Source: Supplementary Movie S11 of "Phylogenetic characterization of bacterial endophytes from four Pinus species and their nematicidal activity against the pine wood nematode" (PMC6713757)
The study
The authors isolate bacteria living inside the needles, stems and roots of four pine species in Korea, and test in vitro whether ethyl acetate extracts of these bacteria affect eggs, L3/L4 juveniles and adults of Bursaphelenchus xylophilus, the nematode that causes pine wilt disease. Nematodes are reared on the fungus Botrytis cinerea, washed and placed in 96-well plates, about 100 per well, then scored as live or dead under a microscope.

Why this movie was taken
It is the water-only condition (control 1) of the adult assay, with no extract, solvent or nematicide. It belongs to a set that also has a solvent control, the nematicide abamectin and two bacterial extracts. Adults are collected after 9 days of culture; their stated average length is 773 µm. The supplementary legend says "L3/L4 adult stage", so the exact stage mix is unclear. Single panel, greyscale transmitted-light image, no marker. Seven frames, about 24 h after treatment; frame interval not stated. Scale bar 100 µm.

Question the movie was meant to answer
What is the condition of the nematodes after 24 h in water, judged by their posture and whether they move?

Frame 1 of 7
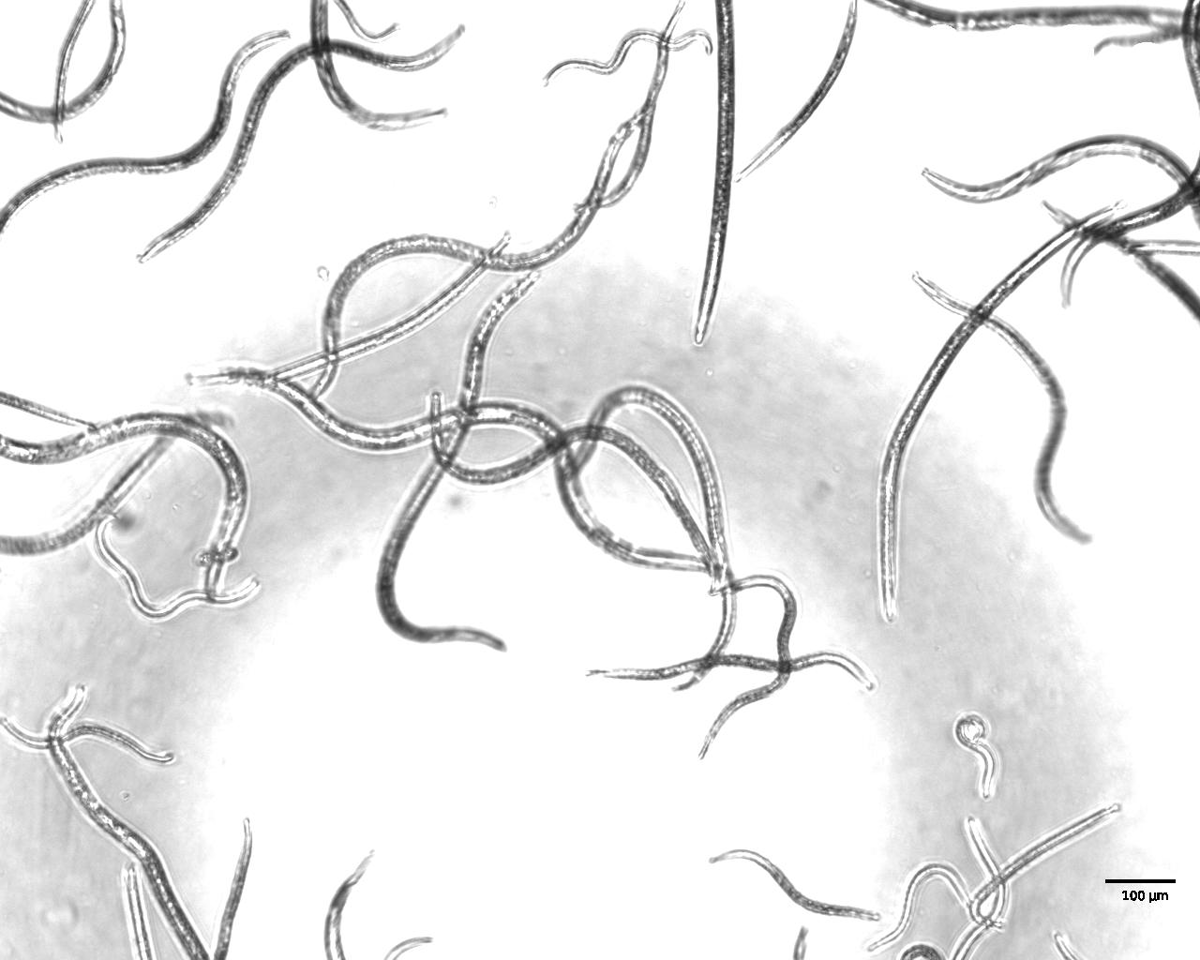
These are pine wood nematodes after about a day in water with no food, and this control asks whether they still have working muscles and nerves. In nematodes generally, longitudinal muscles along the back and belly contract alternately against pressurised body fluid held in by an elastic cuticle. Motor neurons excite one side while inhibiting the other, so bends travel along the body. Abamectin, used elsewhere in this set, blocks this by opening glutamate-gated chloride channels; water alone should not.

The population is mixed: long, thick animals consistent with adults lie among thin, much shorter ones that are probably juveniles. Most bodies hold smooth S-shaped curves or loops, and several overlap or loop around one another, as expected if muscle tone differs along the body. A few large worms are nearly straight or only gently arched, a posture often linked with paralysis or death in this species, though a living worm can pass through it. Bodies look intact, with clearer ends and a granular middle, probably intestine rich in stored lipid that could sustain a fasting animal.

Posture therefore suggests that many are alive, but a single frame cannot show movement. The test is whether these bends change, especially in the straight worms.

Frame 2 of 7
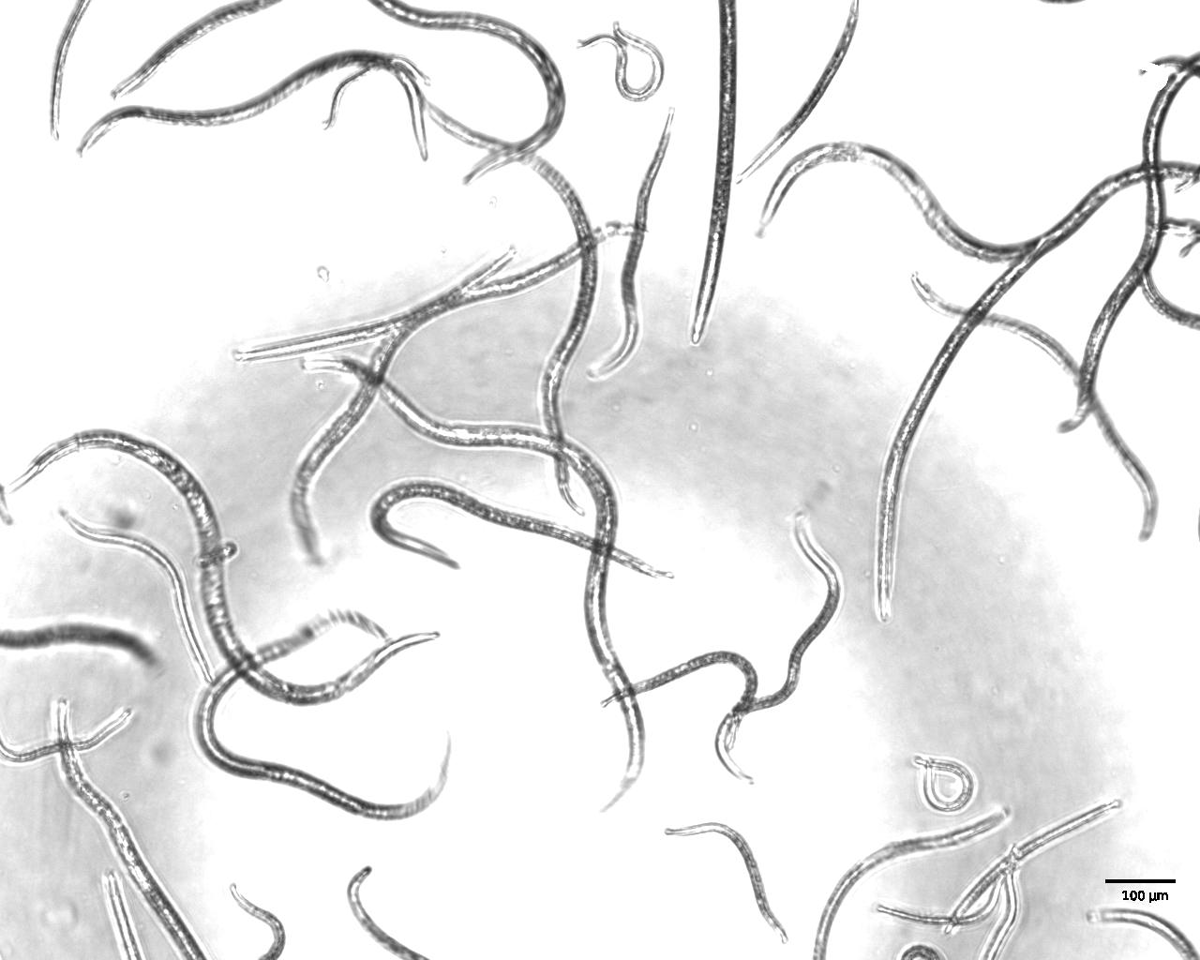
Most of these nematodes are alive and moving: their nerves and body-wall muscles still work after a day in water. About one second separates the frames, and in that time the looped adults across the middle of the group have uncrossed and taken up new S-curves and hooks, and small worms, probably juveniles, have recurled. Fluid flow cannot explain this, because several worms stay in place while neighbours change both shape and position. Alternating contraction of back and belly muscles is the likely cause. Some body ends are smeared into comb-like stripes, a camera effect of movement during the exposure, so those ends were swinging fast.

The large straight worm near the top has barely changed, nor have a thin arched neighbour just to its right, a larger arched worm further right, and a slender, slightly bowed worm to the left. They could be dead, paralysed or resting, and one second of stillness cannot separate these. Their stillness fits the earlier suspicion about straight posture, but some displacement elsewhere may be passive, from neighbours pushing. One image per second is too sparse to measure bending rate.

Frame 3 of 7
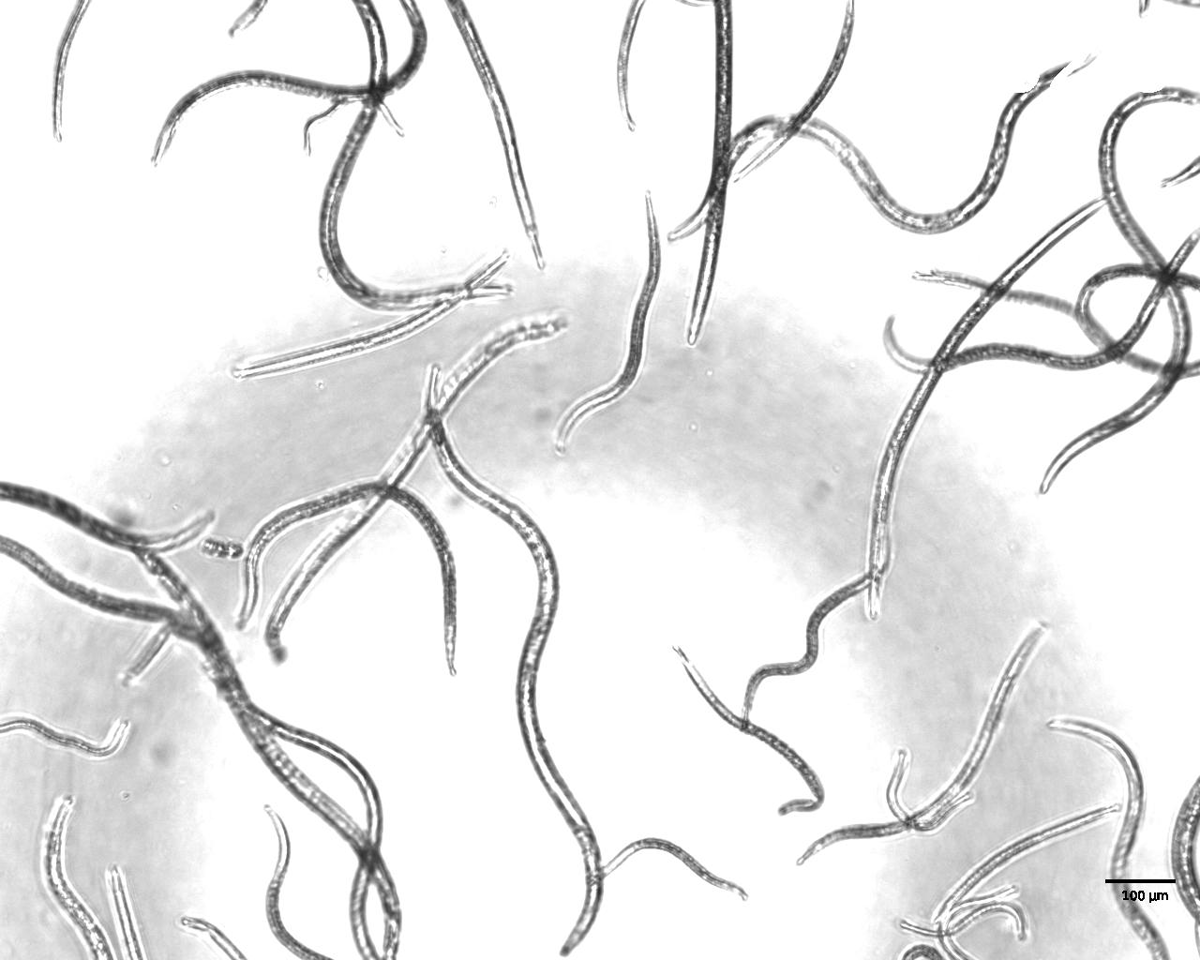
The nematodes keep swimming strongly, so their neuromuscular system is not merely twitching but can sustain repeated bending after a day in water. In the middle of the group the adults have again rearranged within about a second: one long body now carries several alternating bends along its length, the pattern expected when back and belly muscles contract in turn. Two adults to the left have wound around each other, probably because swimming bodies collided and entangled. Small worms that were curled into rings are no longer there, and whether they uncurled or swam away cannot be traced.

A granular, lobed oval about 60 µm long, probably an egg, shifts only about 10 µm and turns slightly as the adult lying over it leaves, so worms can nudge it but no current is sweeping the field. A thin worm beside the straight adult has shifted about 100 µm and deepened its bend.

The straight adult and its thin arched neighbour keep their shape, with at most about 10 µm of shift, even with an active worm now lying across them. The larger arched worm to the right also holds. Two quiet seconds are weak evidence, since a resting worm could easily be still that long.

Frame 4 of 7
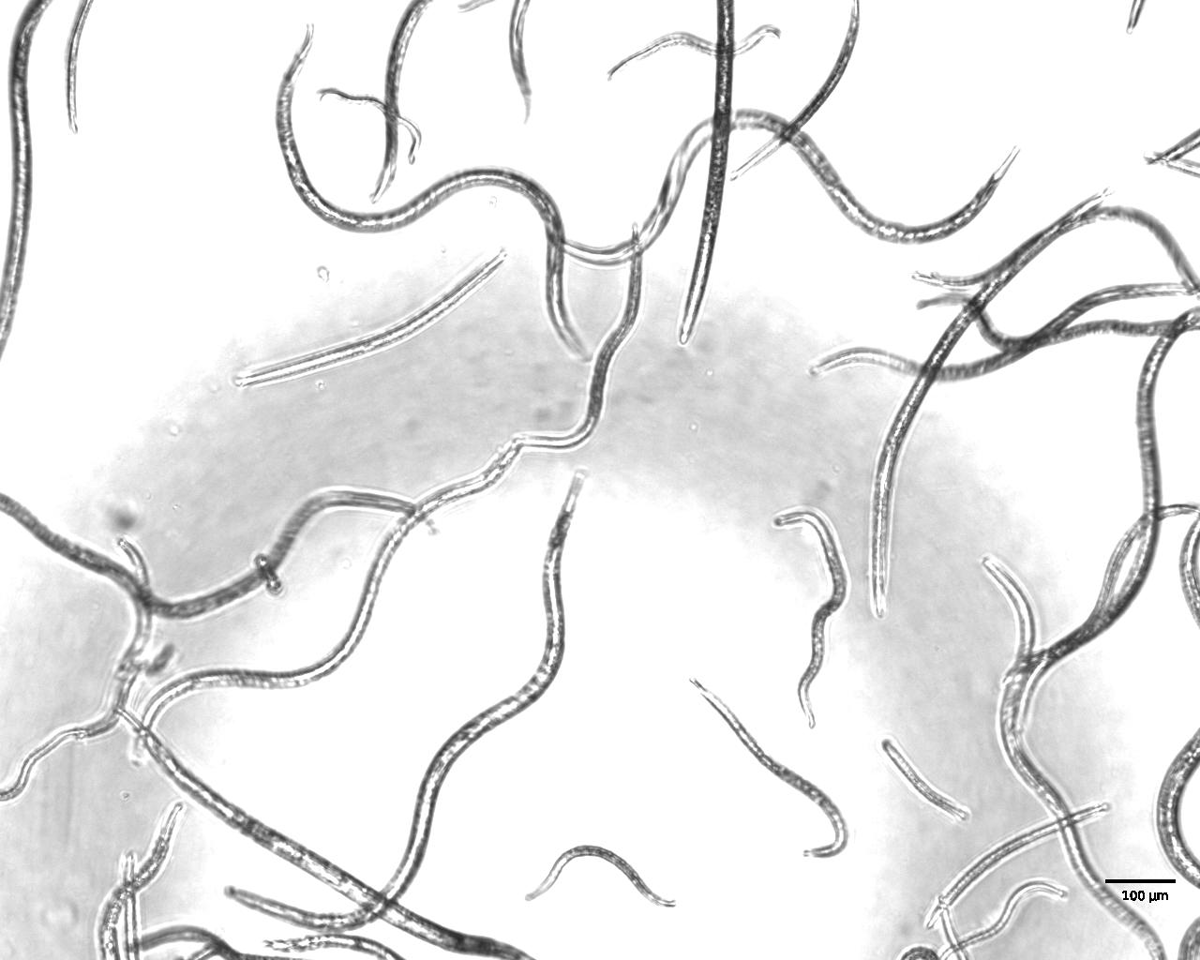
Contact between swimming nematodes is brief and does not trap them. Where two adults were wound together on the left a second ago, no twined pair remains, only differently curved bodies that cross; individuals cannot be matched one to one, but the pair must have separated or moved off. Others overlap tightly on the right. Several long worms again hold alternating bends, and small worms have changed place or reshaped their hooks, so juveniles as well as adults probably keep working muscles.

The probable egg has shifted about 75 µm and turned beneath a passing adult, most likely pushed by it, since the still worms nearby were not carried along.

The straight adult has tilted only slightly, probably nudged by an active adult lying across it. Its thin arched neighbour and the larger arched worm to the right barely change. The slender worm to the left lies free of any swimmer and still holds the same shallow bow as in the earlier frames, so that bow is its own resting shape, not one forced by a neighbour. These make up a small group that is inactive over a few seconds. However, another nearly straight worm near the top has left its place, so straight posture alone does not show death.

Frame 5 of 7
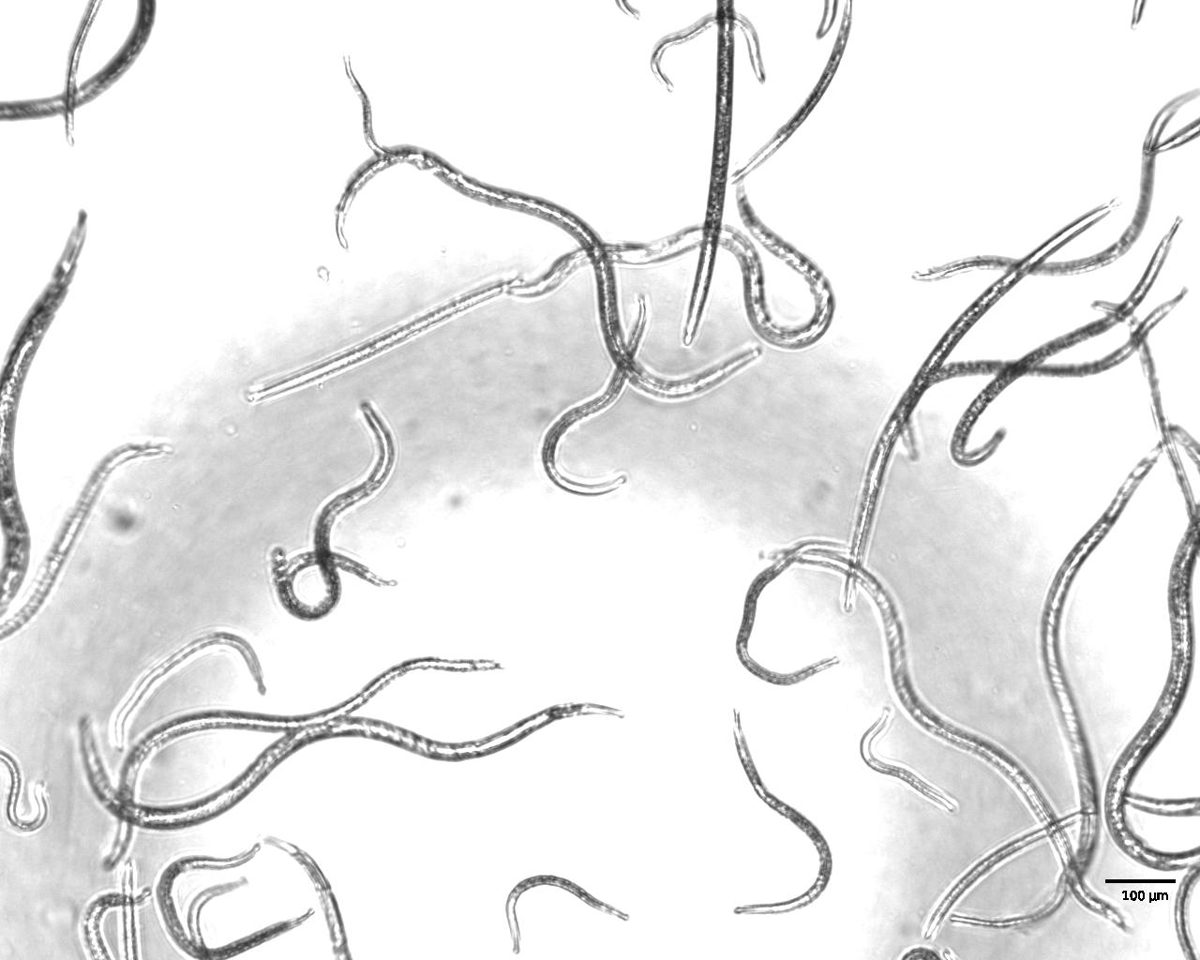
The nematodes continue to bend and travel, which points to motor circuits that still generate new bends rather than bodies set in one curve. Two adults at the lower left now lie crossed with long alternating bends, while a smaller worm nearby has coiled into a tight ring beside the probable egg. At the lower right, a small worm, probably a juvenile, holds one end in a hook with no neighbour touching it, so its own muscles most likely made the bend. It lies where a shorter, nearly straight worm lay a second earlier, about 155 µm long in view against 235 µm now; either that animal was tilted out of the plane, as its blurred dark end suggests, or another took its place.

The straight adult and its thin arched neighbour still hold their shape. The larger arched worm on the right has swung its lower end by about 40 µm. The slender worm on the left has lost its bow and lies straight, just as a swimmer's end meets one of its ends. Active worms touch both, so pushing could have moved them without muscle contraction. They remain candidates for dead or paralysed animals, but rest is not excluded.

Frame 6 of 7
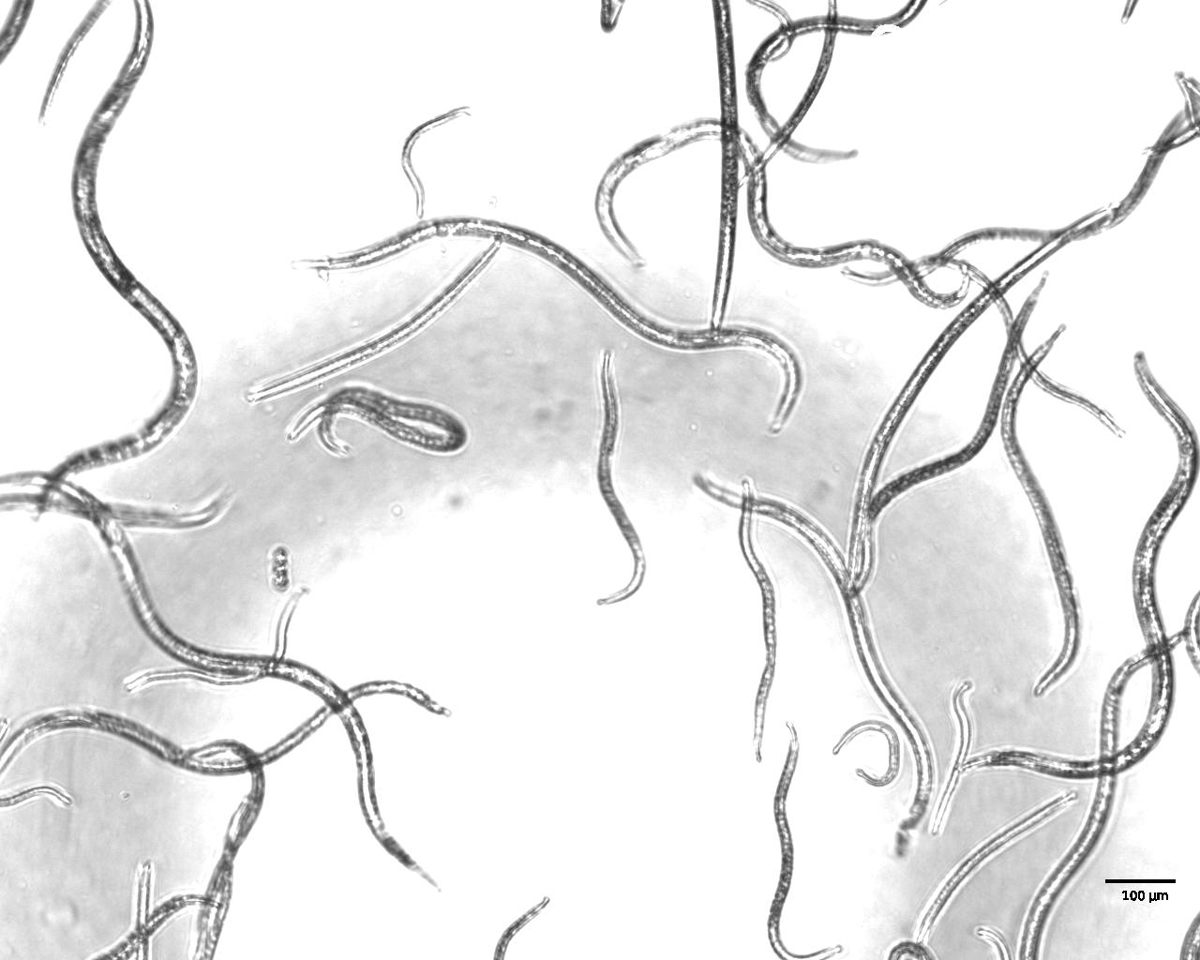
The nematodes can still contract one side of the body strongly enough to fold it. Just below the slender worm, a worm that may be the coiled one from the last frame now forms a hairpin, with its two ends together and no neighbour wrapped around it. Strong one-sided muscle contraction is the likely cause; in *C. elegans*, similar deep bends turn the animal. The crossed adults have been replaced by long bodies carrying alternating bends, and one body end at the left is doubled by fast swinging. The probable egg lies uncovered where the coil had been.

The slender worm has returned to the shallow bow it held in the first four frames: one end stayed put while the other swung back by roughly 55 µm, and an active adult now lies over only its tip. The swimmer at its end probably pushed it straight a second ago, and an elastic body would spring back to its resting shape without muscle, although active bending is possible. The straight adult's lower end has also swung about 40 µm, yet the body remains straight and a swimmer touches it, so passive pivoting is likely. Its thin arched neighbour and the larger arched worm on the right change little.

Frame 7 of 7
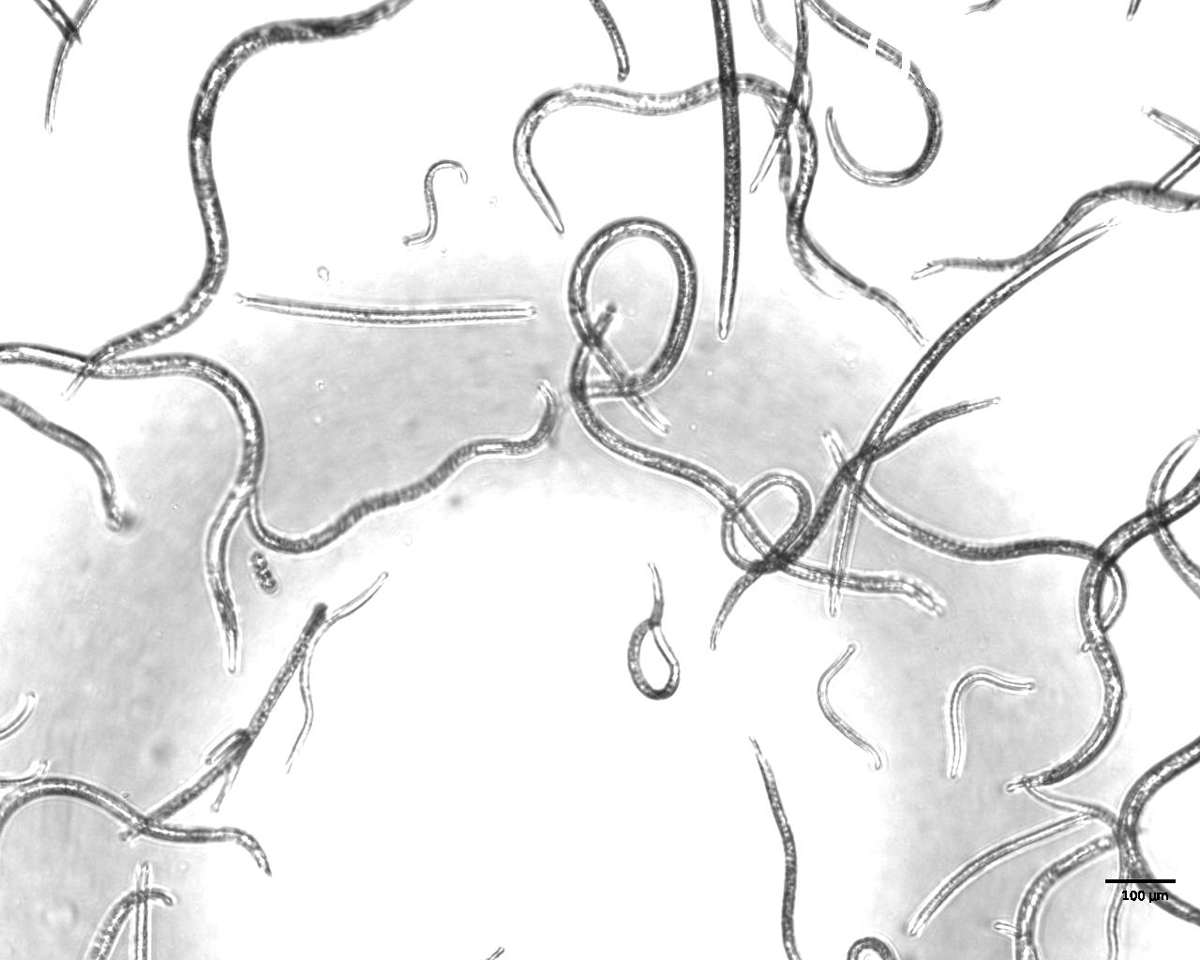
The nematodes finish this roughly six-second sequence still bending strongly, so most have working nerves and body-wall muscles after a day in water. In the centre, long bodies now cross in wide loops. The lone small worm below appears to have moved and closed from an S into a loop, untouched by neighbours, so its own muscles probably did this. Another small worm, near the top, has recurled.

The slender worm has turned by about 30° and, with no swimmer across it, is only about half as bowed as a second ago. It also lay free three frames earlier, but then with its full bow, so simple recoil to one resting shape does not account for both. Weak muscle contraction, a roll about its long axis that hides part of the bow, or a recent push are all possible, and it is no longer a clear case of a dead body.

The straight adult stays rigid beneath a swimmer, and the larger arched worm on the right keeps its arch. The thin arched neighbour has swung about 45 µm near the top and lies straighter, with active worms crossing it, so pushing may explain this. Water therefore leaves a largely active population with a few worms that are dead, paralysed or resting over these seconds, a baseline for judging the treatments.

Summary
Pine wood nematodes swim by alternately contracting back and belly muscles against pressurised body fluid and an elastic cuticle. After about 24 h in water, most still do this. The frames are one second apart, so the movie covers about six seconds; that is too sparse to measure bending rate.

Frame 1 shows S-curves, loops and a few straight bodies. By frame 2, adults and small worms, probably juveniles, had changed shape and place while a few neighbours stayed put. Two adults were wound together in frame 3, and no twined pair remained there in frame 4. In frame 5 a small worm held a hook with no neighbour touching it. One worm folded into a hairpin in frame 6, and in frame 7 another appeared to close into a loop.

The straight adult only pivoted, and the larger arched worm on the right changed little. The slender worm was bowed in frames 1–4, straight in frame 5 with a swimmer at its end, bowed again in frame 6 and half as bowed in frame 7 with nothing touching it.

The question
After 24 h in water, most nematodes are alive and moving, with flexible, changing postures. The movie answers this clearly for the population: between successive seconds about 13–16% of the image changes strongly, much as in the solvent control (12–16%), against 0.3% or less in the abamectin movie, where bodies lie fixed in arcs and lines.

For individuals the answer is partial. Besides the worms followed in the notes, a small arched worm at the lower right, a thin straight one at the lower left and a thin one at the upper left largely hold their places. A handful may be dead, paralysed or resting. Six seconds of stillness cannot show death: other studies of this species require a straight body that stays still even after transfer to clean water (PMC4941398, PMC6833073). The authors' legend scores every worm in this control as alive, which these frames neither prove nor contradict.

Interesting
1. Some still, pale worms are only about 300–420 µm long. They could be juveniles resting during a moult rather than dead; *C. elegans* goes quiet then, often keeping one bend in the body (PMC4099128). Their stillness is fairly clear over six seconds; moulting is a guess. Tracking them for hours, touching them and looking for shed cuticle would test it.

2. Many adults carry more than one bend along the body (frames 3, 4 and 6), as they do in the solvent control, whereas *C. elegans* swimming in thin fluid has a wavelength longer than its body and makes C-shaped bends (PMC4277086). This species may use a different gait, or contact with the plate floor and with other worms may matter. I am moderately sure of the shape and unsure of the cause. High-speed imaging in deep and shallow water, with varied viscosity, would separate these.

3. The probable egg, about 60–70 µm long, looks divided into three or four lobes whenever it lies uncovered (frames 3, 6 and 7), perhaps a cleaving embryo. If so, development had begun at or before the assay. A cluster of other cells, such as fungal spores from the culture, is not excluded. Confidence is low at this resolution. Higher magnification, a DNA stain and following it to hatching would test it.

